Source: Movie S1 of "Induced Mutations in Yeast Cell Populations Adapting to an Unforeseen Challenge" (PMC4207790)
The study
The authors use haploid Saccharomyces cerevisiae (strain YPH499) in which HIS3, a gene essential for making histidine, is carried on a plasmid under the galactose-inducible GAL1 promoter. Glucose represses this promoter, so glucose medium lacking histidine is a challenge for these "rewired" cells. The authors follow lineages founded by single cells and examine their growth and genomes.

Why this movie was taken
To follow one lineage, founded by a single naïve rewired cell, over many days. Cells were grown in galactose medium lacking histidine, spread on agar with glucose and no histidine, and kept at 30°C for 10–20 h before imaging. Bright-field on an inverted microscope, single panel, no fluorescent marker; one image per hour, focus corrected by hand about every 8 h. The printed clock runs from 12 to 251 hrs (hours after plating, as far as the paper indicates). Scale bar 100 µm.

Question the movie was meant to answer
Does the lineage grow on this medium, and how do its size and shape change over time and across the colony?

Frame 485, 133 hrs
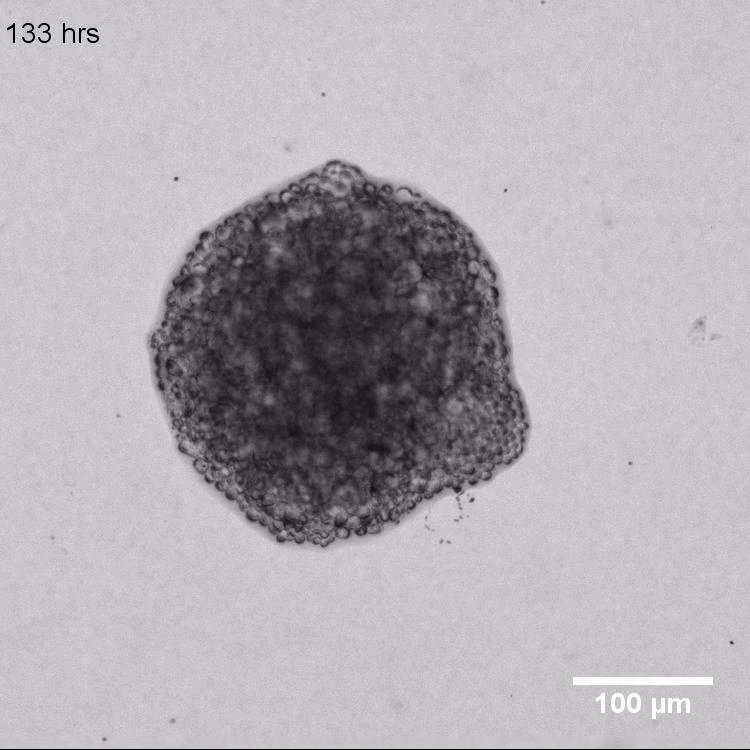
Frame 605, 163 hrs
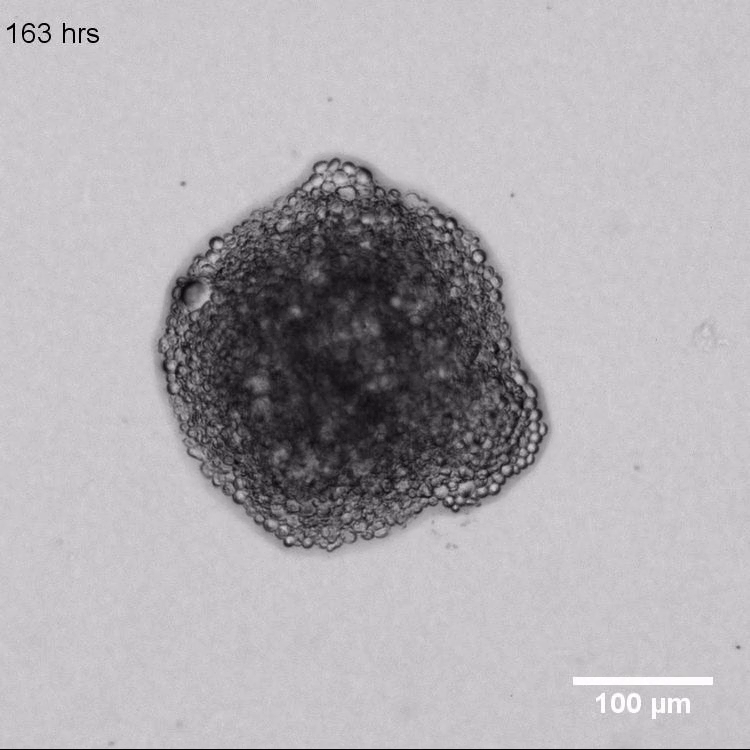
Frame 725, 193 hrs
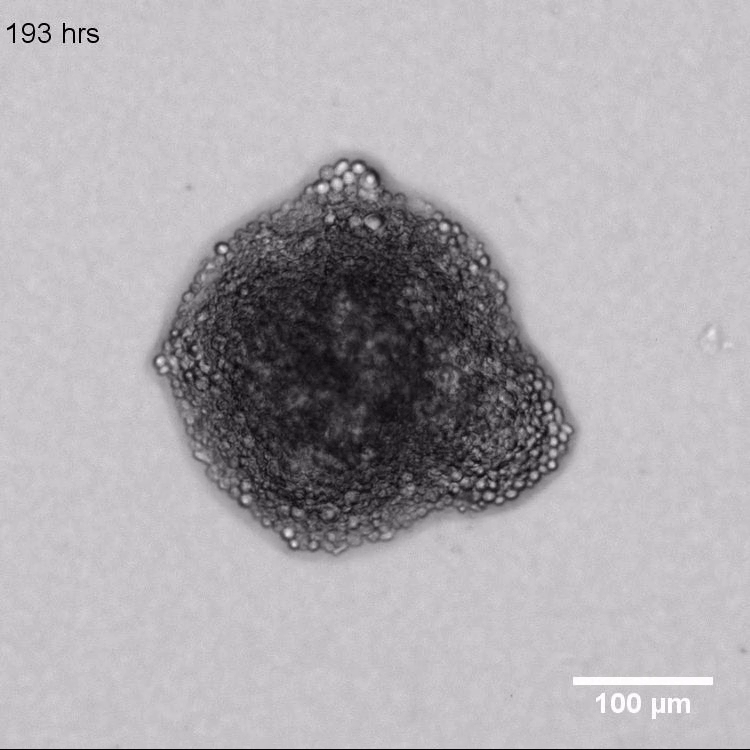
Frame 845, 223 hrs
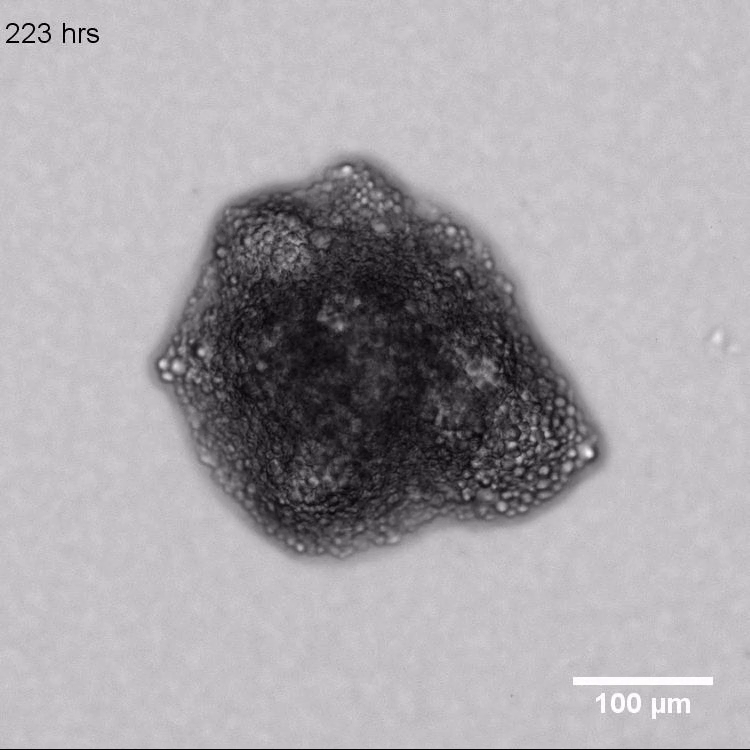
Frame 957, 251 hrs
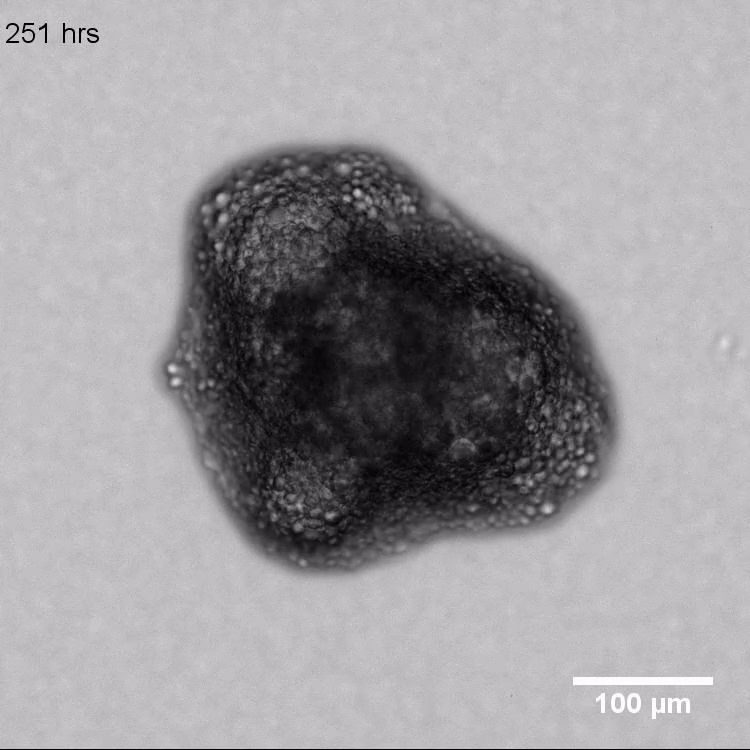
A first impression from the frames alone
Vigorous recovery recurs at separate sites after widely different delays. Seen: after the first patch at about 112 hrs, a second lobe swells from about 208 hrs and a third crown is distinct by 237 hrs, with little-changed rim between them. Inference: either cells of one small lineage switch independently with a broad waiting time, or one earlier altered ancestor left scattered descendants that expressed the change late. A founder of a few thousand descendants giving at least three recoveries would be high for an ordinary single-gene mutation, pointing to plasmid-number, chromosomal or epigenetic change, but the movie gives no genotype.

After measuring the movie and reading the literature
Stalled yeast colony restarts at scattered spots
One colony grown from a single yeast cell stalls in medium it is not wired for, then restarts growth at two clear and several weaker separate spots about 100 hours apart, which the authors already report using this same movie.

What could not be tested comes first: there is one colony, no second movie, no marker and no sequence from these lobes. Cause and ancestry are therefore not visible here.

A yeast cell whose histidine gene is shut off by glucose founded this colony. It grew, stalled, then restarted in patches. The reader saw this correctly. With stage drift removed, the southeast edge begins to move at about 108-112 h and the northwest edge between 205 and 210 h; a control stretch of rim stays within 5 um of where it was at 100 h. New area in the northwest goes from 133 um2 at 205 h to 4910 at 249 h. Swelling of the interior confirms both foci in windows free of focus jumps: southeast at 112-131 h and northwest in 5 of 5 windows from 190 h exceed every background site, and a second tracking test agrees.

The southern crown is plain to see late and its edge then outgrows the control rim, 872 against 188 um2 at 249 h, but it is weak. Its swelling beats the highest background site in only 5 of 10 windows, and in the second test before 202 h it does not; the crownless colony centre gives similar values. I thought at first that it began before the northwest lobe; that is not shown. 'Vigorous' fits two foci, not three. The reader missed a likely inner eastern focus from about 202 h, beside the first patch, and a northern cap, so the rim between lobes is not wholly still.

Do the foci arise separately? The tissue between the first patch and the northwest barely moves, so seeding is unlikely there, though a few carried cells would escape notice; for the eastern site seeding remains open. A shared, non-genetic state passed down from one ancestor is not excluded.

The source paper reports the finding itself. It describes 'staggered foci of cell division distributed throughout the micro-colony (Movie S1, 120-220 hrs)', repeats it in the movie legend and shows this colony in Figure 1. On other lineages the authors made the test that the reader asked for: an average of 19 adapted colonies per single-cell lineage over 56 lineages, with private changes, duplicated chromosomes in 5 of 28 strains and no called small mutation in 11 of 28. Carrying that over to this colony is inference. A later paper holds that mutation is the main route in this system. Plasmid number stays unaddressed.

New here are only the per-focus timings in one colony, so the score is low.

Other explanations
1) A shared earlier heritable change expressed late: about 0.15. For: not excluded by private mutations if it is non-genetic; no genotype here. Against: listed DNA changes are private in other lineages.
2) First patch seeds others: about 0.05 for NW and S, about 0.35 for E, which adjoins it. Against: median hourly motion 0.07-0.15 um/h to 218 h and no visible path. Limit: single cells cannot be followed in this thick colony, and a few carried cells would be missed.
3) Cross-feeding from the first patch as main cause: about 0.1. For: E lies beside SE. Against: NW is opposite; spread-out cells also adapt. Not tested here.
4) Plasmid number: cannot tell; the paper's text gives no copy number. Related chemostat work used an integrated copy, so it is not required in general.
5) Focus or drift artefact: under 0.03 for SE and NW; about 0.15 for E; about 0.1 for the S crown existing, about 0.5 for its apparent early onset.
6) Background-rate single-gene mutation alone: about 0.05; argued from the paper's counts, not from the movie.

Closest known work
PMC4207790 (opened; nearest): the same colony and same statement, with genomes of other lineages. Left as new: only the per-focus onset and area numbers. PMC5919758 (opened in passages): yeast URA3 under non-native promoters; arrested microcolonies resume growth stochastically over days, about 1 cell in 1000, heritable, tested against mutation; there whole colonies, not foci in one colony. PMC3847162 (passages): same rewired system, over 50% of naive cells form colonies within two weeks, unstable state; no foci. PMC3445480 (passages): HIS3 under cell-cycle promoters, many colonies, dispersed times. PMC2929630: tried, not available.

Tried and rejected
My earlier claim that S started before NW: withdrawn as shown, since background and centre sites reach similar values. My earlier claim that the first patch stalls and is outpaced: narrowed. SE area growth slows (about 77 um2/h at 114-129 h, 37 at 129-165 h) but then speeds up to 108 at 185-197 h and 92 at 215-249 h, close to NW's 118; the flow grid also missed its outer part. Control swelling is not zero: background maxima reach 16-33 in some windows, and the window 94-104 h, with a focus jump at 97 h, gave up to 16.6 at the centre before any focus. Common edge steps near 133, 154, 201 h are focus changes. Debris drift after 244 h was extrapolated. No waiting-time fit: too few events. Nine searches found no earlier per-focus timing in such a colony.

